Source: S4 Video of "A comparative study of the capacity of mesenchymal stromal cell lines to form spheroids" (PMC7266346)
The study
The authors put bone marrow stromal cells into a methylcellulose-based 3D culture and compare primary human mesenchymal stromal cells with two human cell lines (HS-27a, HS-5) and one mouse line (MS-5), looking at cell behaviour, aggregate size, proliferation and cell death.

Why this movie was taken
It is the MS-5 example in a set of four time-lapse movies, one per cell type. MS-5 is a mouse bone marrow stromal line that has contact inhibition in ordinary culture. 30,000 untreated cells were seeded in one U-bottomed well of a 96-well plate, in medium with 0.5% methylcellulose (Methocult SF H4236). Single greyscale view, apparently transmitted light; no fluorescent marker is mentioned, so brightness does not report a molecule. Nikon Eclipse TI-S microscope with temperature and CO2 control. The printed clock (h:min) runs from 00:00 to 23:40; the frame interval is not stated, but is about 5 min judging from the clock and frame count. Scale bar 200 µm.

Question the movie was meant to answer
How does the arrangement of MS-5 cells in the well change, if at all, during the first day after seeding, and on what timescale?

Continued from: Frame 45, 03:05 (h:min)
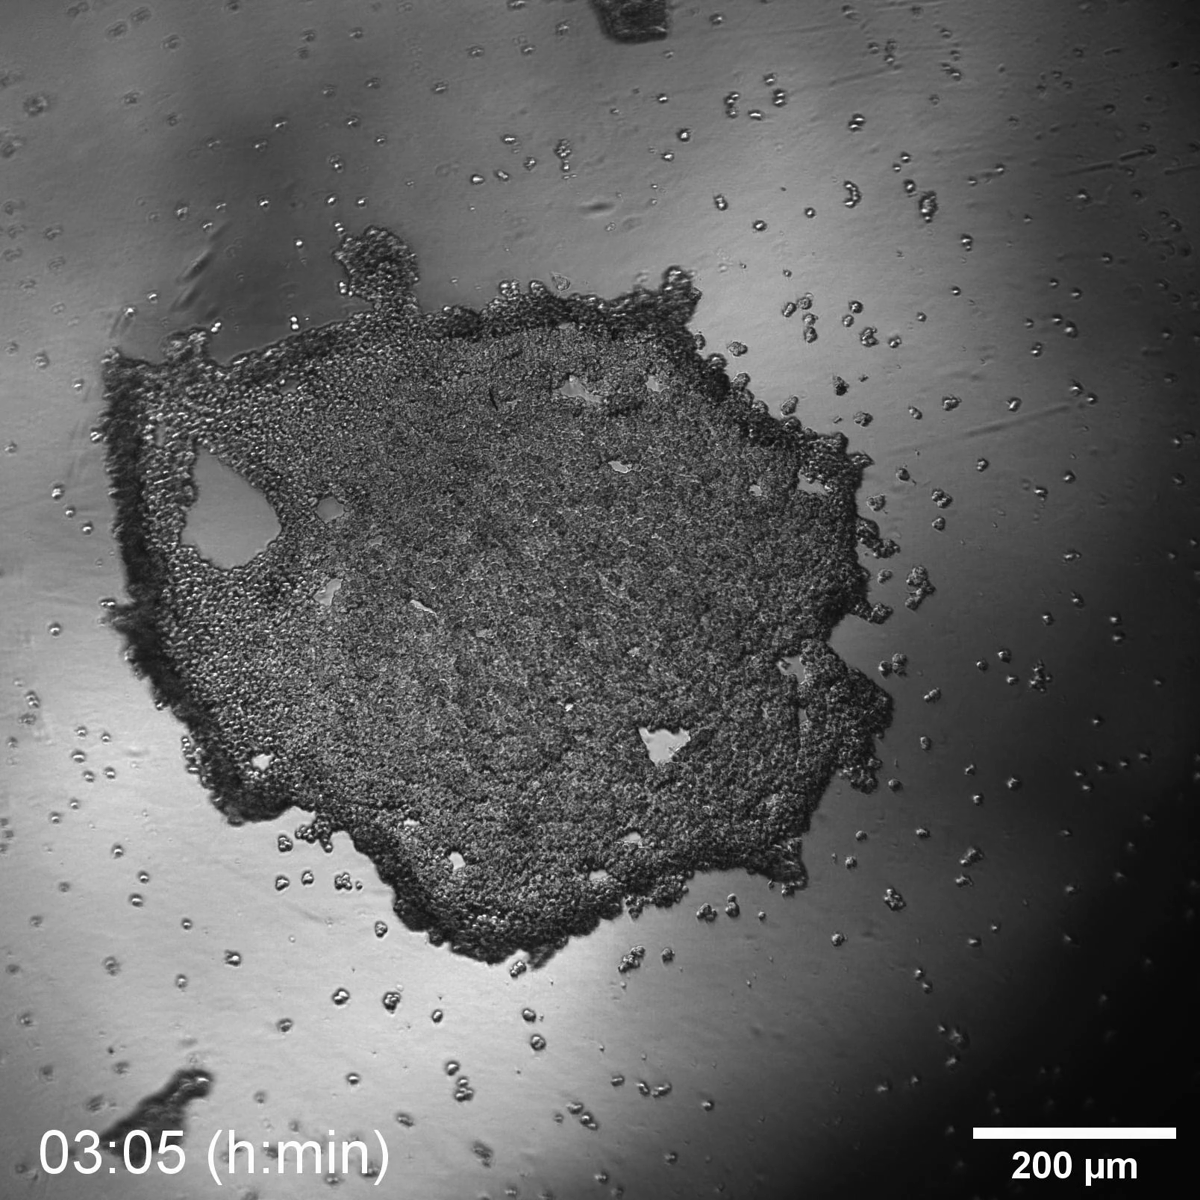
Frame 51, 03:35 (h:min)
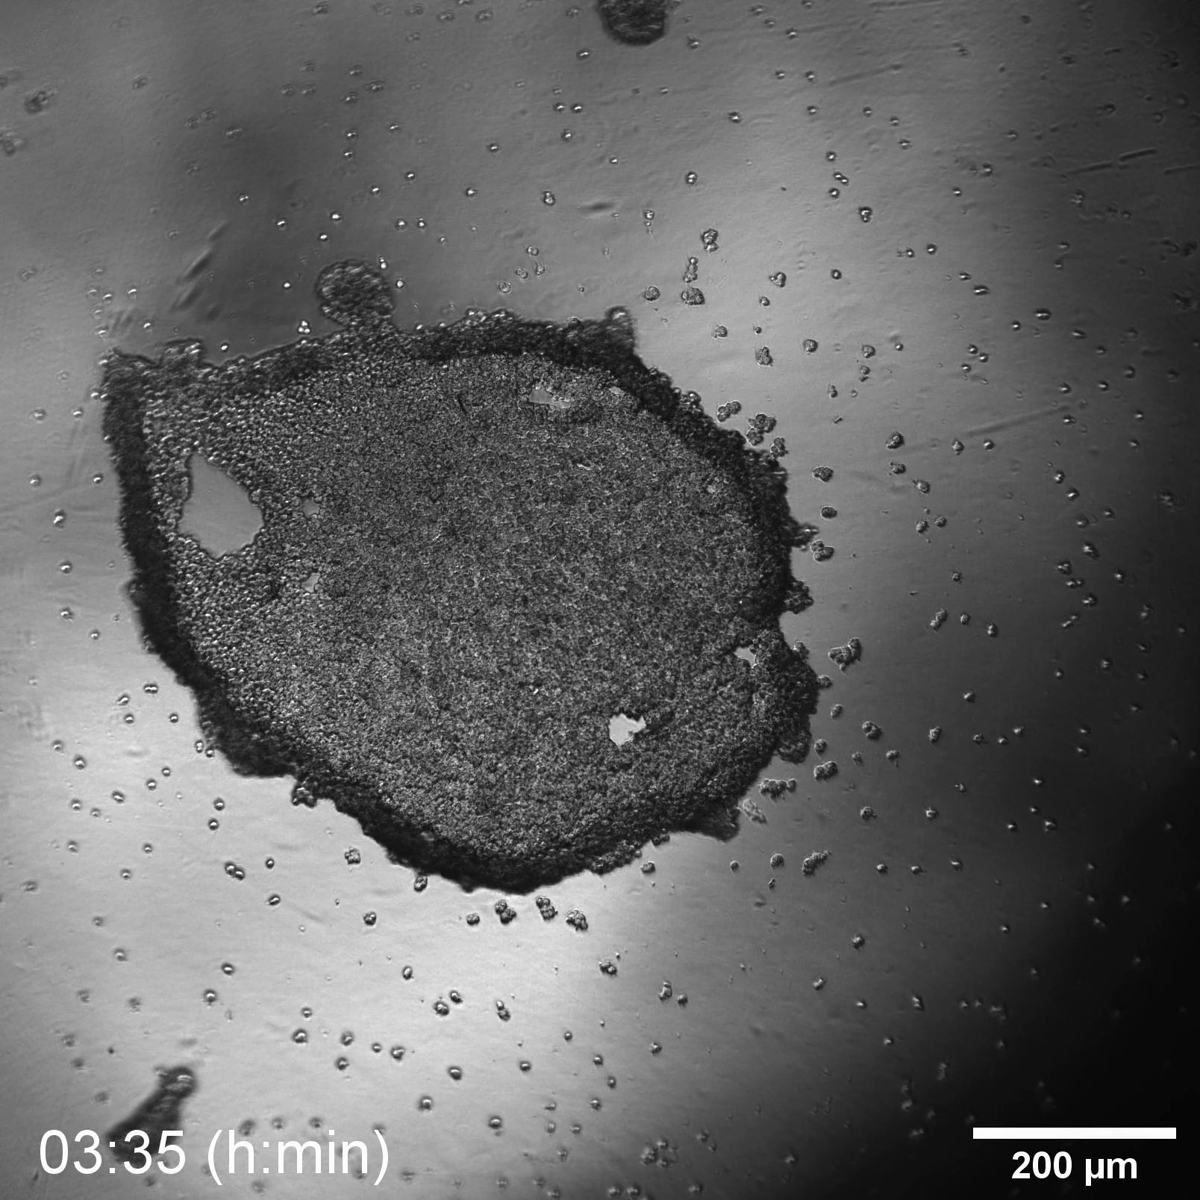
The MS-5 aggregate keeps contracting at an undiminished pace, and its edge is becoming a thick, continuous cuff. The right and lower margins each move in about 70 µm in 30 min, roughly 2 µm/min, while the upper-left corner stays put and becomes a point, giving the body a teardrop outline. That narrows my earlier suggestion of pinning to this corner, since the lower-left margin does advance; what holds the corner is unclear.

Several small gaps near the lower and right edges vanish as the dark rim reaches them, suggesting the edge rolls or piles inward over the sheet. The interior shortens too: the lower-right gap shifts about half as far as the right margin and shrinks, and the large left gap loses about a third of its area, mostly because its right border advances.

The detached clump above changes from angular to rounded, and a tethered knob on the upper rim becomes smoother. Both fit adhesion and cortical actomyosin tension minimising exposed surface locally, which slope-driven crowding would not readily explain. The central cells still form a broad sheet.

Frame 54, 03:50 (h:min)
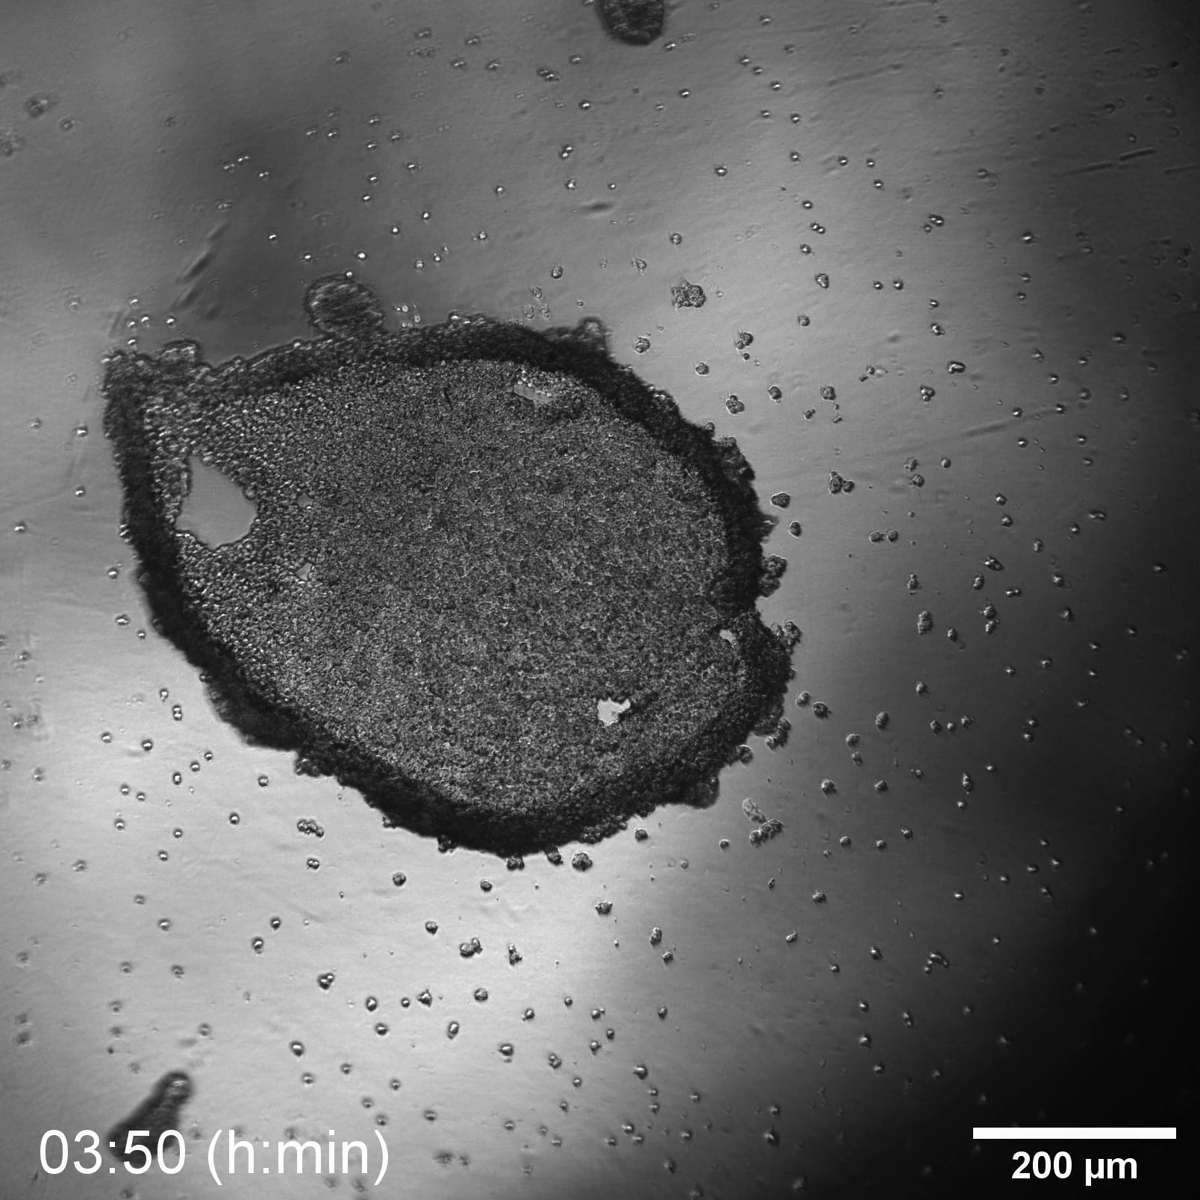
The MS-5 aggregate keeps contracting, with its lower and right sides drawn toward the fixed upper-left corner. The lower edge rises about 35–40 µm in 15 min, roughly 2.5 µm/min, and the right edge moves in about 20–35 µm; the corner and upper rim barely move. The lower-right gap travels about 20–25 µm up and left, so the interior moves along with the cuff. This fits tension through cell–cell contacts, probably driven by actomyosin, with the corner acting as an anchor. The gap stays jagged while shrinking, as if pulled unevenly.

The right-hand small gap nearly disappears as the cuff closes on it, while the large left gap loses about a sixth of its area.

Above and to the right, loosely strung clumps gather into one compact cluster, suggesting that the cells still stick on meeting, although sliding may have brought them together. The aggregate remains a rimmed sheet.

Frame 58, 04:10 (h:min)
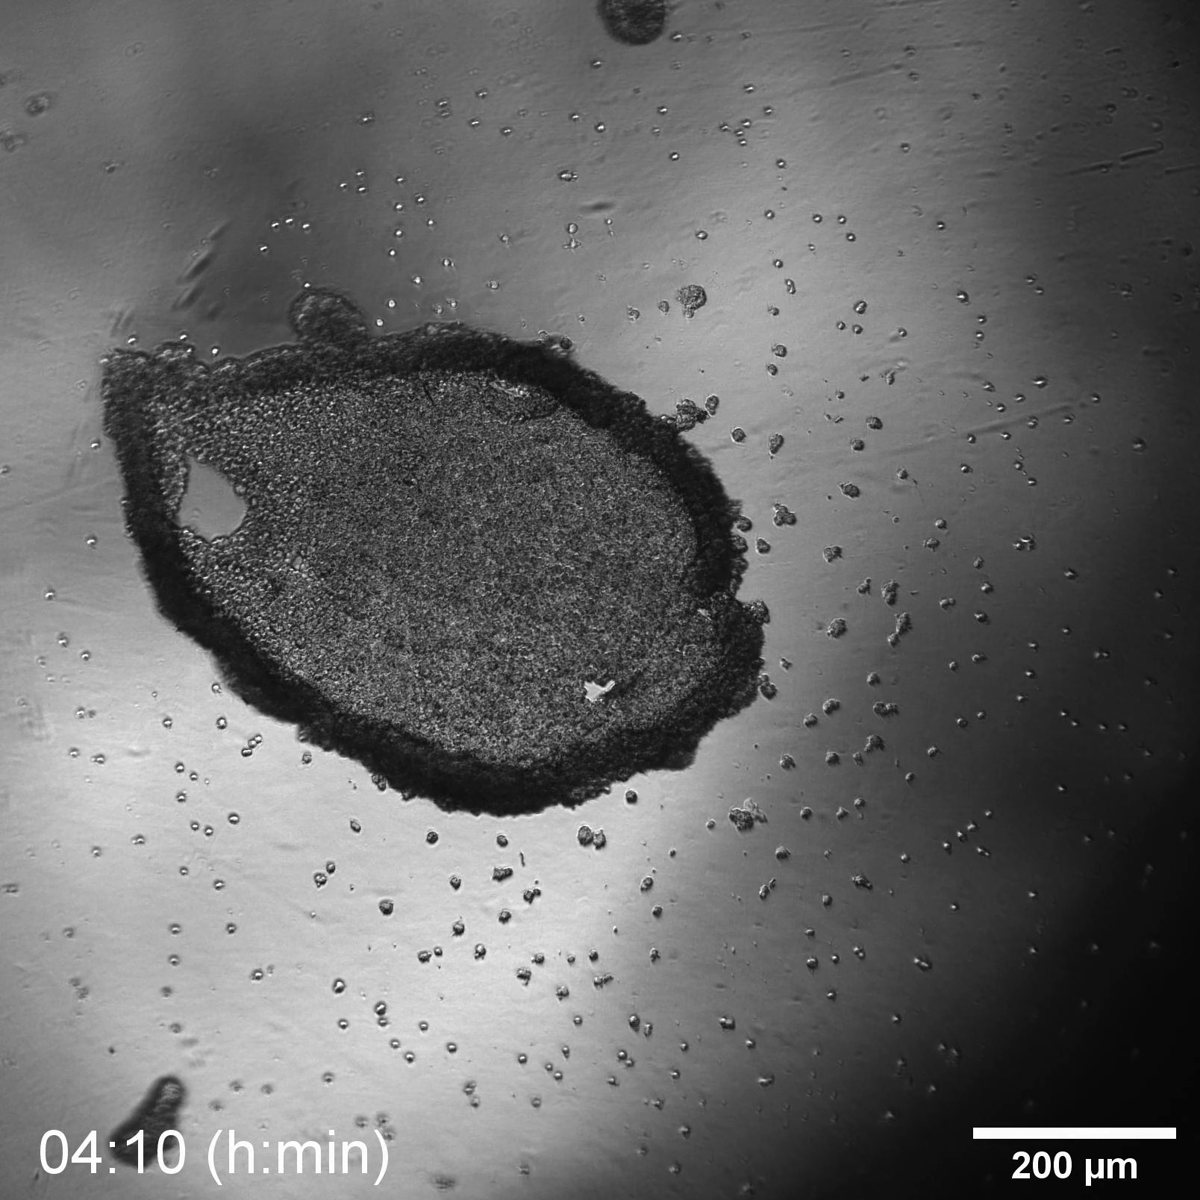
The MS-5 aggregate keeps pulling in toward its fixed upper-left corner. Over 20 min the lower edge advances about 40 µm and the right edge about 30 µm, a slightly slower pace of 1.5–2 µm/min, while the corner holds. The right rim thickens modestly, probably as cells pile up or fold inward.

Interior tissue takes part: the lower-right gap travels about 25 µm up and left and shrinks. The large left gap loses about a quarter of its area because its right border moves about 10 µm toward a nearly stationary left border, so the displacement fades toward the anchor. Such a gradient is what a sheet pulling against a fixed corner would show, which favours actomyosin tension passed through cell–cell contacts.

Free bodies keep sliding too: several small clumps below the aggregate move about 50–60 µm, faster than the edge retracts, so sliding could still help push the margin. One clump just beyond the lower-right margin moves about 25 µm in 10 min, then stops on reaching a pale fragment that was already stationary, where it is probably stuck. Fewer bumps now stand out along the lower margin, consistent with their absorption into the rim. The centre remains a sheet.

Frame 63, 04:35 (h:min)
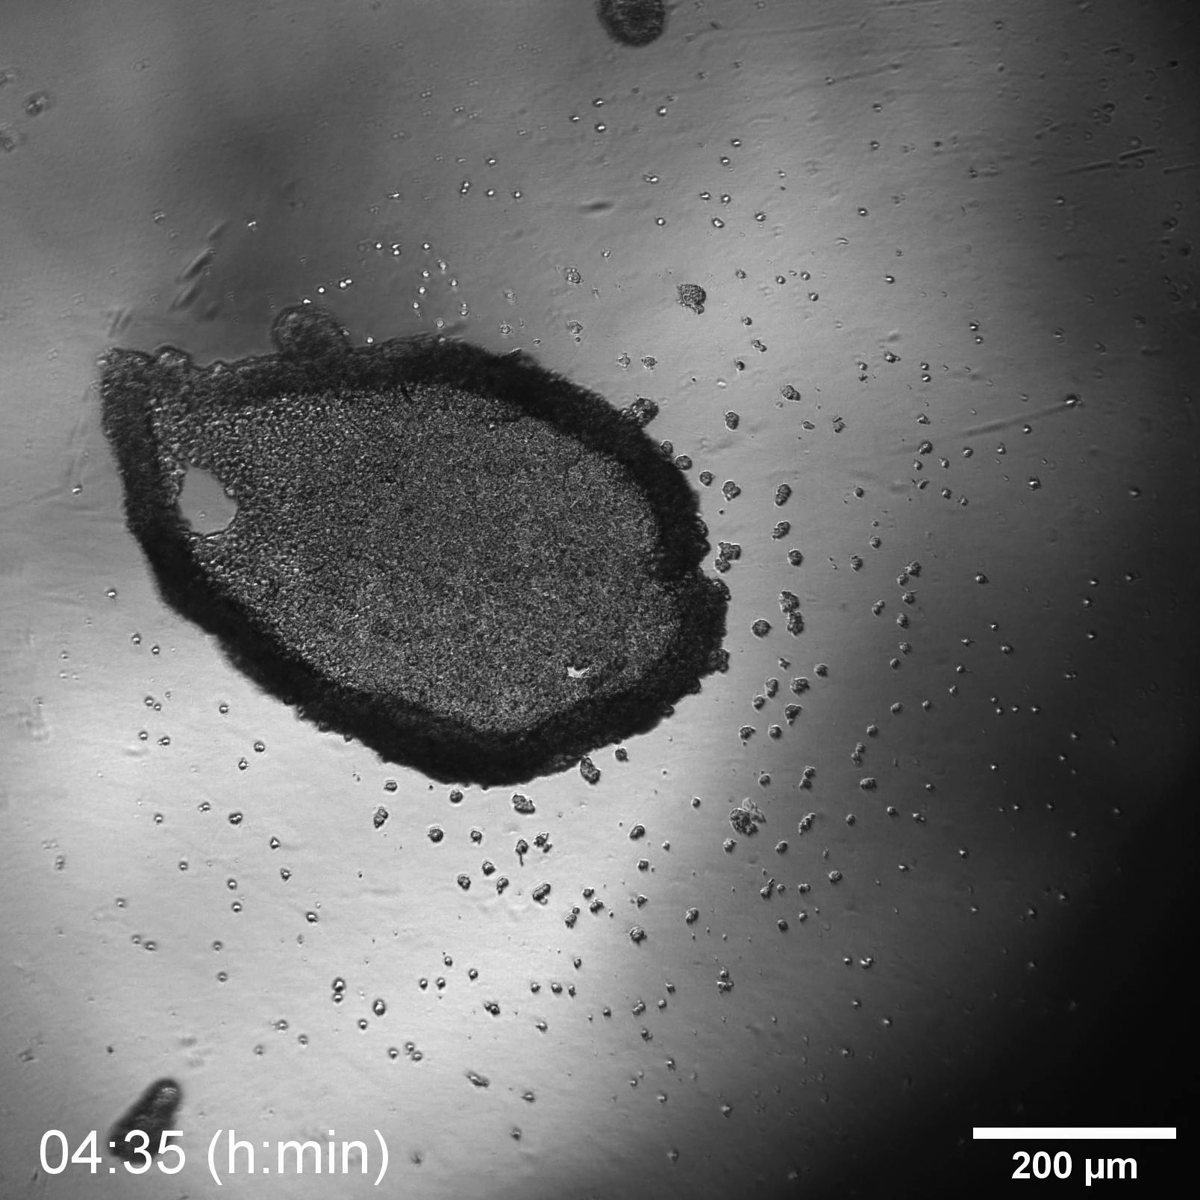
The MS-5 aggregate keeps contracting toward its upper-left corner, but more slowly. Over 25 min the right edge draws in about 35 µm and the lower edge about 25–30 µm, roughly 1–1.5 µm/min, while the corner holds. The lower-right gap travels about 25 µm up and left and shrinks to a sliver. The left gap narrows again, mainly from its right side. The knob on the upper rim is carried some 20 µm toward the corner, so the cuff itself is being pulled along. Resistance from the thickening tissue could explain the slowing.

Sliding still recruits cells: a free clump below the aggregate moves steadily at about 2.5–3 µm/min, overtakes the retracting lower edge and all but reaches it. The clump resting against the pale fragment beyond the lower-right margin does not move, but other clumps collect around it, so it is probably stuck to the well floor and acts as a local trap. The best evidence for actomyosin tension remains the uneven displacement within the sheet, which fades toward the corner.

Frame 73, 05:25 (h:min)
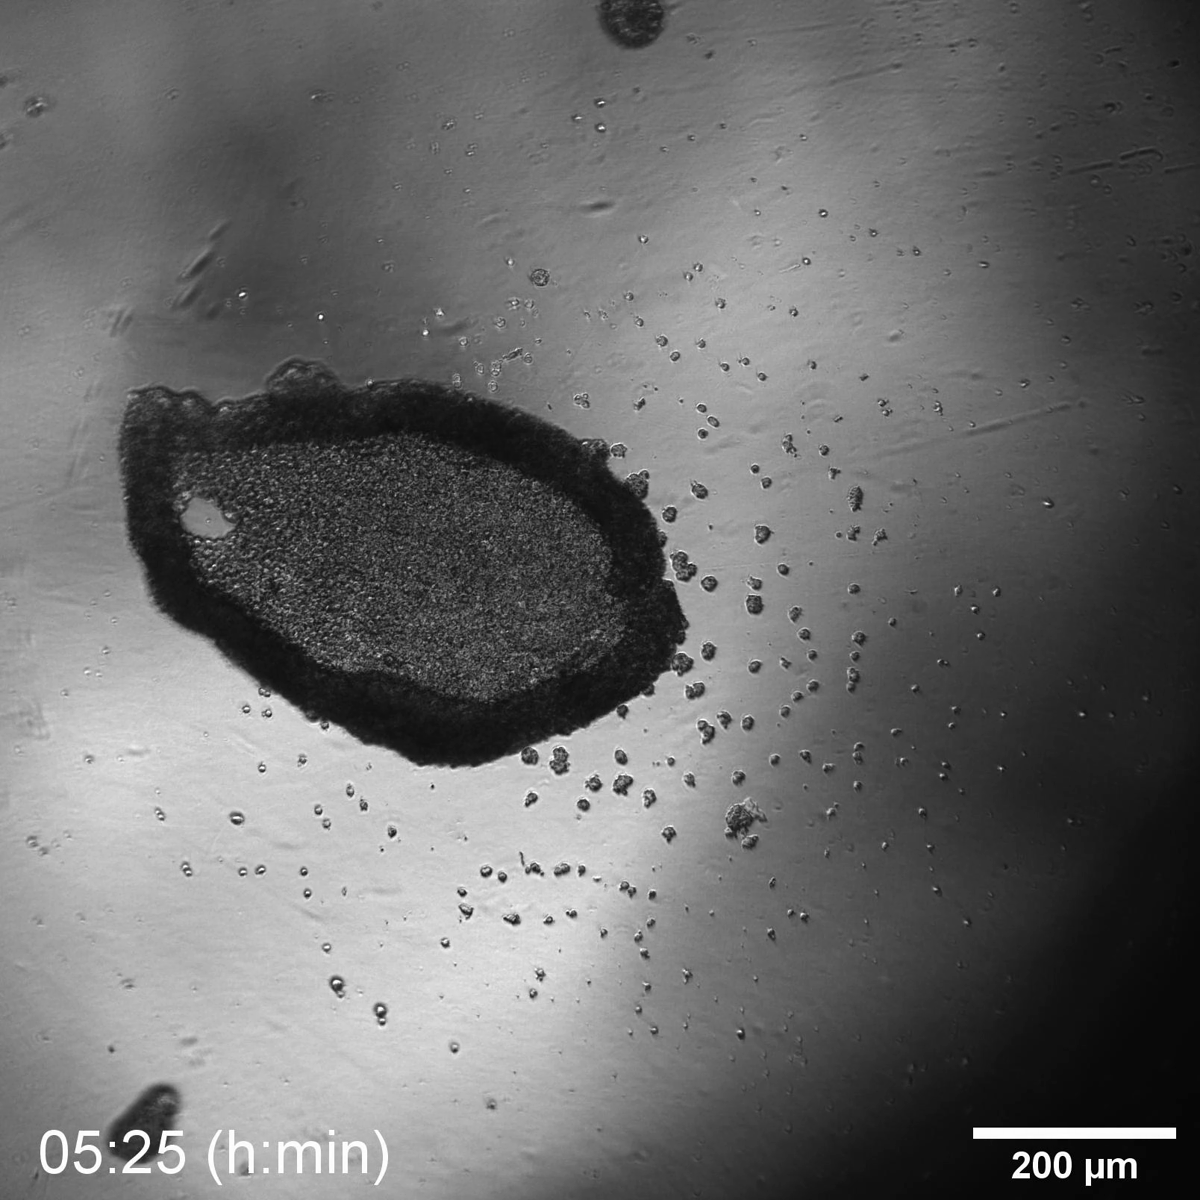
The MS-5 aggregate is losing its anchor, so its upper side can now be drawn inward. The upper-left corner, held for over an hour, starts to give way at about 04:50, is roughly halfway by 05:00 and ends about 45 µm from its old position, toward the body. The upper rim and its knob descend about 40 µm, while the lower edge rises only about 20 µm and briefly stalls as the corner yields. An attachment breaking or peeling under sustained tension would explain this, so the anchor was only temporary. The left end itself still barely moves inward, so the release is partial.

The body deforms rather than simply sliding: the left gap's upper border drops about 30 µm toward a stationary lower border, roughly halving its area, and the lower-right gap closes completely. The right edge slows to about 0.8 µm/min. As the cuff broadens, particularly near the corner, cells are probably being folded or piled into a thicker ring, whose stiffness may resist further shrinkage. A free clump above resumes sliding at about 6 µm/min and nearly reaches the rim, so recruitment continues.

